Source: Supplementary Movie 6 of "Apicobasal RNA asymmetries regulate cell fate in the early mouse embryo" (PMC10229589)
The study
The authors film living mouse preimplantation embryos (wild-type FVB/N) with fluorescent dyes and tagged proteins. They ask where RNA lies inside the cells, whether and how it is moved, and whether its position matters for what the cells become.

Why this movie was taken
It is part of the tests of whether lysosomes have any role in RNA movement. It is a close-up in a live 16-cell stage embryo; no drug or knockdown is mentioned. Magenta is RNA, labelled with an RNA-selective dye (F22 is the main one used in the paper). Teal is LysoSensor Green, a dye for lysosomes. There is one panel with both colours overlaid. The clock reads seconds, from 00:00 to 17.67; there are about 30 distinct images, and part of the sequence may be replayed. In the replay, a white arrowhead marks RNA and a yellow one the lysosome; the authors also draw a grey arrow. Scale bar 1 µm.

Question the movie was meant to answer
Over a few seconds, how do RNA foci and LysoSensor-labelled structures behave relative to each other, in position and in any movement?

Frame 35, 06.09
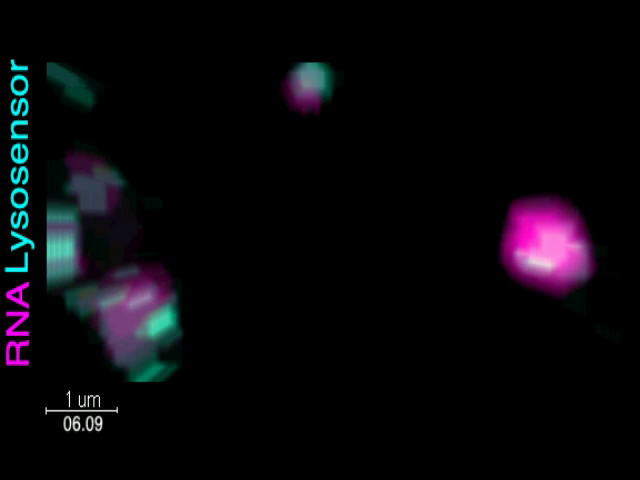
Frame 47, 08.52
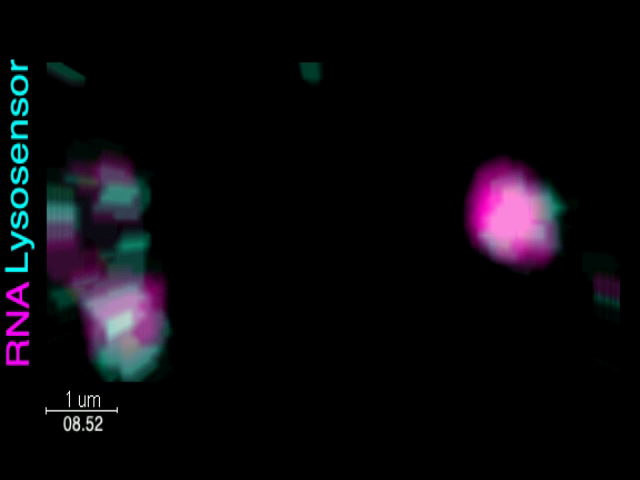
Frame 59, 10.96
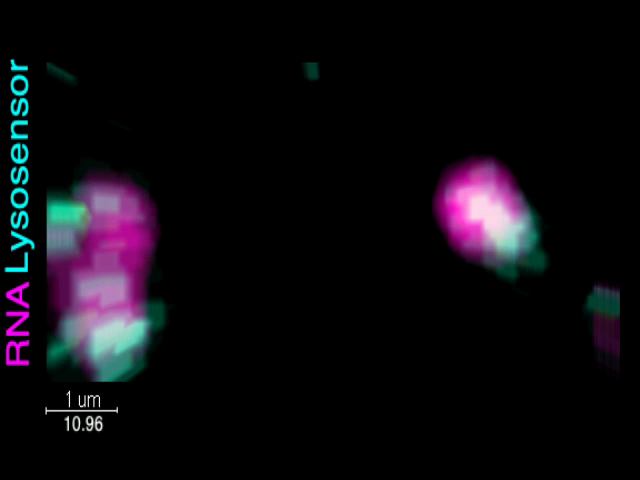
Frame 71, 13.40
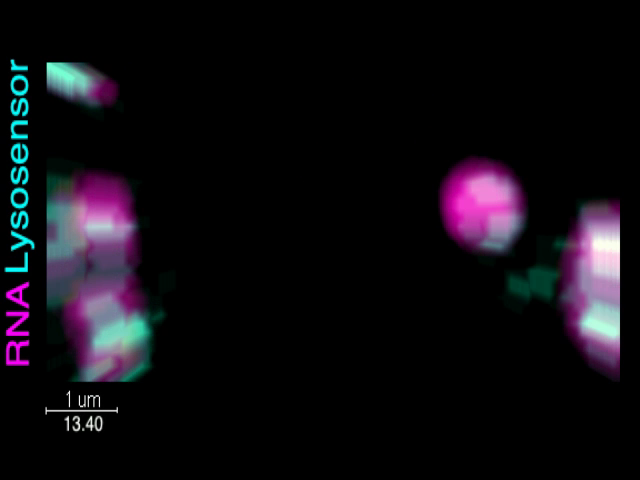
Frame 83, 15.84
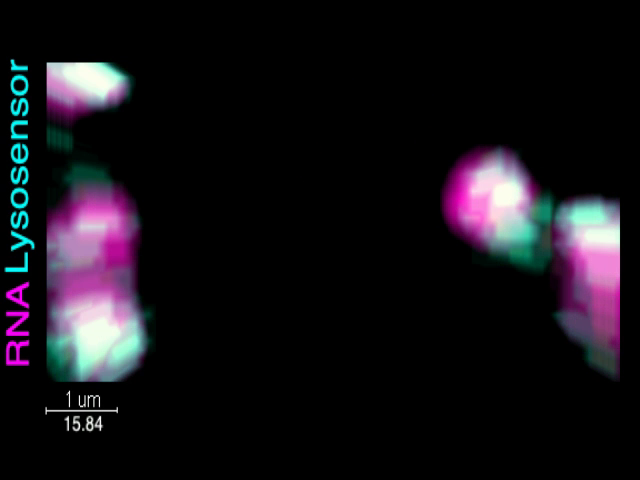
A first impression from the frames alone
The pair retraces its outward route and parks at a place it had crossed earlier. Seen: after stalling at 06.09-07.30 the body backs up along a path that runs beside its outward route, offset by roughly 0.2 µm. It settles within about 0.1-0.2 µm of where it was at 03.05 and stays there from about 11 s to the end. The cluster edge meanwhile draws away by several tenths of a micrometre and the body does not follow. Inference: random motion or bulk flow would not be expected to return cargo along its own route and hold it there. One filament or bundle used in both directions, an elastic tether anchored near the 03.05 position, or a local docking site would all fit. The fading retreat speed favours a tether or relaxation over a steady motor run. The notes describe the reversal but not the return to the earlier position.

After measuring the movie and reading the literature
RNA–lysosome pair backs up its own path, parks
In one filmed case, a lysosome-linked clump of RNA in a 16-cell mouse embryo ran about 3 µm in six seconds, stalled, slid back 1 µm along nearly the same line and stayed there; this looks like ordinary back-and-forth cargo motion, and its cause was not tested.

This rests on one pair, one reversal, one embryo, and no test of cause was possible: no filament is labelled in the movie, no drug was used, and depth was not measured.

The movie was made to show a lysosome carrying an RNA body through a blastomere. The body does travel, but it does not keep all it gains. Tracking the 30 distinct images shows an outward run to about 6 s, a stall of about 1.2 s, then a 1.0 µm slide back along nearly the same line. It settles 0.07 µm from where it was at 3.05 s and stays, with a scatter of about 0.05 µm per axis. The return path lies about 0.1 µm to one side, not 0.2 µm. This holds across 16 ways of finding the centre, after a first pass that clipped the body was corrected.

Scene drift does not explain it: while the body went back 0.80 µm, the nearby cluster edge moved 0.02 µm, and when the cluster later withdrew by half a micrometre the body did not follow. The cluster edge did drift out and back by 0.2-0.3 µm over 3-11 s, so a small shared part remains possible.

The interpretation is weaker. A retraced path must end at a point crossed before, and the outward run passed that point at its fastest, so no docking site is indicated. The fading retreat fits exponential relaxation in 15 of 16 variants, but without its first 0.61 s step a constant speed and stop fits better in 16 of 16; the outward leg slows as well. A tether is therefore not favoured. During the retreat the lysosome signal stays on the outward side, so it trails.

I favour ordinary two-way motor cargo on one filament or bundle (0.6), then elastic recoil (0.15), then filament movement or flow (0.1). A neighbour touches the pair in projection just before reversal, but the stall had begun and a larger neighbour later had no effect.

None of 3 other movies gave a safe repeat. Fig. 3e includes panels in which the pair has moved back, unremarked, and Fig. 2j draws two-way RNA transport. Nearest in print is lysosome-borne RNA moving both ways in axons; reversals and tethered recoil are also known. What is left is one out-and-back example in an embryo, and a caution that an example of directed transport gave back about a micrometre within seconds.

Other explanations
1. Passive elastic relaxation after motors let go (about 0.15, lowered after). For: largest step first; tethered endosomes do stall gradually and recoil along the microtubule. Against: the shape evidence rests on one 0.61 s interval; the thin neck seen at 0-0.6 s is gone by 1.2 s, so no tether is visible.

2. Filament sliding or bending, or local flow (about 0.1). For: consistent 0.1 µm sideways shift; cluster edge moves 0.2-0.3 µm out and back over 3-11 s. Against: cluster barely moves during the main retreat. No neighbour is close enough to test local flow.

3. Contact with the body at the right edge (about 0.05). For: they touch in projection at 6.70-7.31 s, just before reversal. Against: the stall began at 6.09 s, and a larger body arriving at 13.4-16 s did not move the parked pair.

4. Depth difference or focus (about 0.05). Methods give a single 1 µm plane for such imaging; RNA is saturated at 255 and LysoSensor area varies 0.16-1.03 µm². The in-plane return survives, but the two paths could differ in depth.

5. Docking at a fixed site (about 0.05): allowed, no positive evidence. Pure diffusion: disfavoured for the retreat.

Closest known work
Nearest: PMC6890474 (opened, passages): RNA granules ride lysosomes through Annexin A11, moving anterograde and retrograde in axons. Same cargo pairing, both directions. Left as new: one pair, in a mouse blastomere, going out and back on nearly one line within 10 s; the passages read do not describe a single pair retracing and parking.
PMC10662051 (opened, passages): dynein/kinesin-3 vesicles run, pause and reverse. Same motion; purified system, no RNA or lysosome.
PMC4674899 (opened, passages): tethered endosomes in axons stall gradually and recoil along the microtubule. Closest to the tether reading; laser-induced tether, fast sampling.
PMC8774281 (opened, passages): lysosome tracks with pauses and backward runs in cultured cells; no RNA or embryo.
PMC9452499 (not opened, search summary): two-way lysosome transport through ARL8.
PMC3640089 (not opened, search summary): two-way RNA transport domains in Xenopus oocytes.
PMC10229589 (opened): source paper.

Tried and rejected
Frame or cluster drift as cause of the retreat: rejected (edge 0.02 µm vs body 0.80 µm). Repeated or spliced images: none beyond frame holds. First tracking clipped the body; redone. Offset of 0.2 µm: about 0.1 µm. 'Fading retreat favours a tether': rejected as robust, it reverses when one interval is dropped. Docking site at 3.05 s: no sign on the way out. Fixed channel shift as the whole reason teal sits ahead: cluster median 0.0, 0.06 µm against a mean 0.17 µm along the path for the pair, though single frames scatter widely. The teal stays on the outward side during the retreat too (mean 0.15 µm), so it trails then and does not lead; this counts against a reading in which the lysosome always leads. Movie 4 repeats: unsafe. Searches on path revisiting, embryo lysosome motility and embryo RNA reversal found nothing closer.

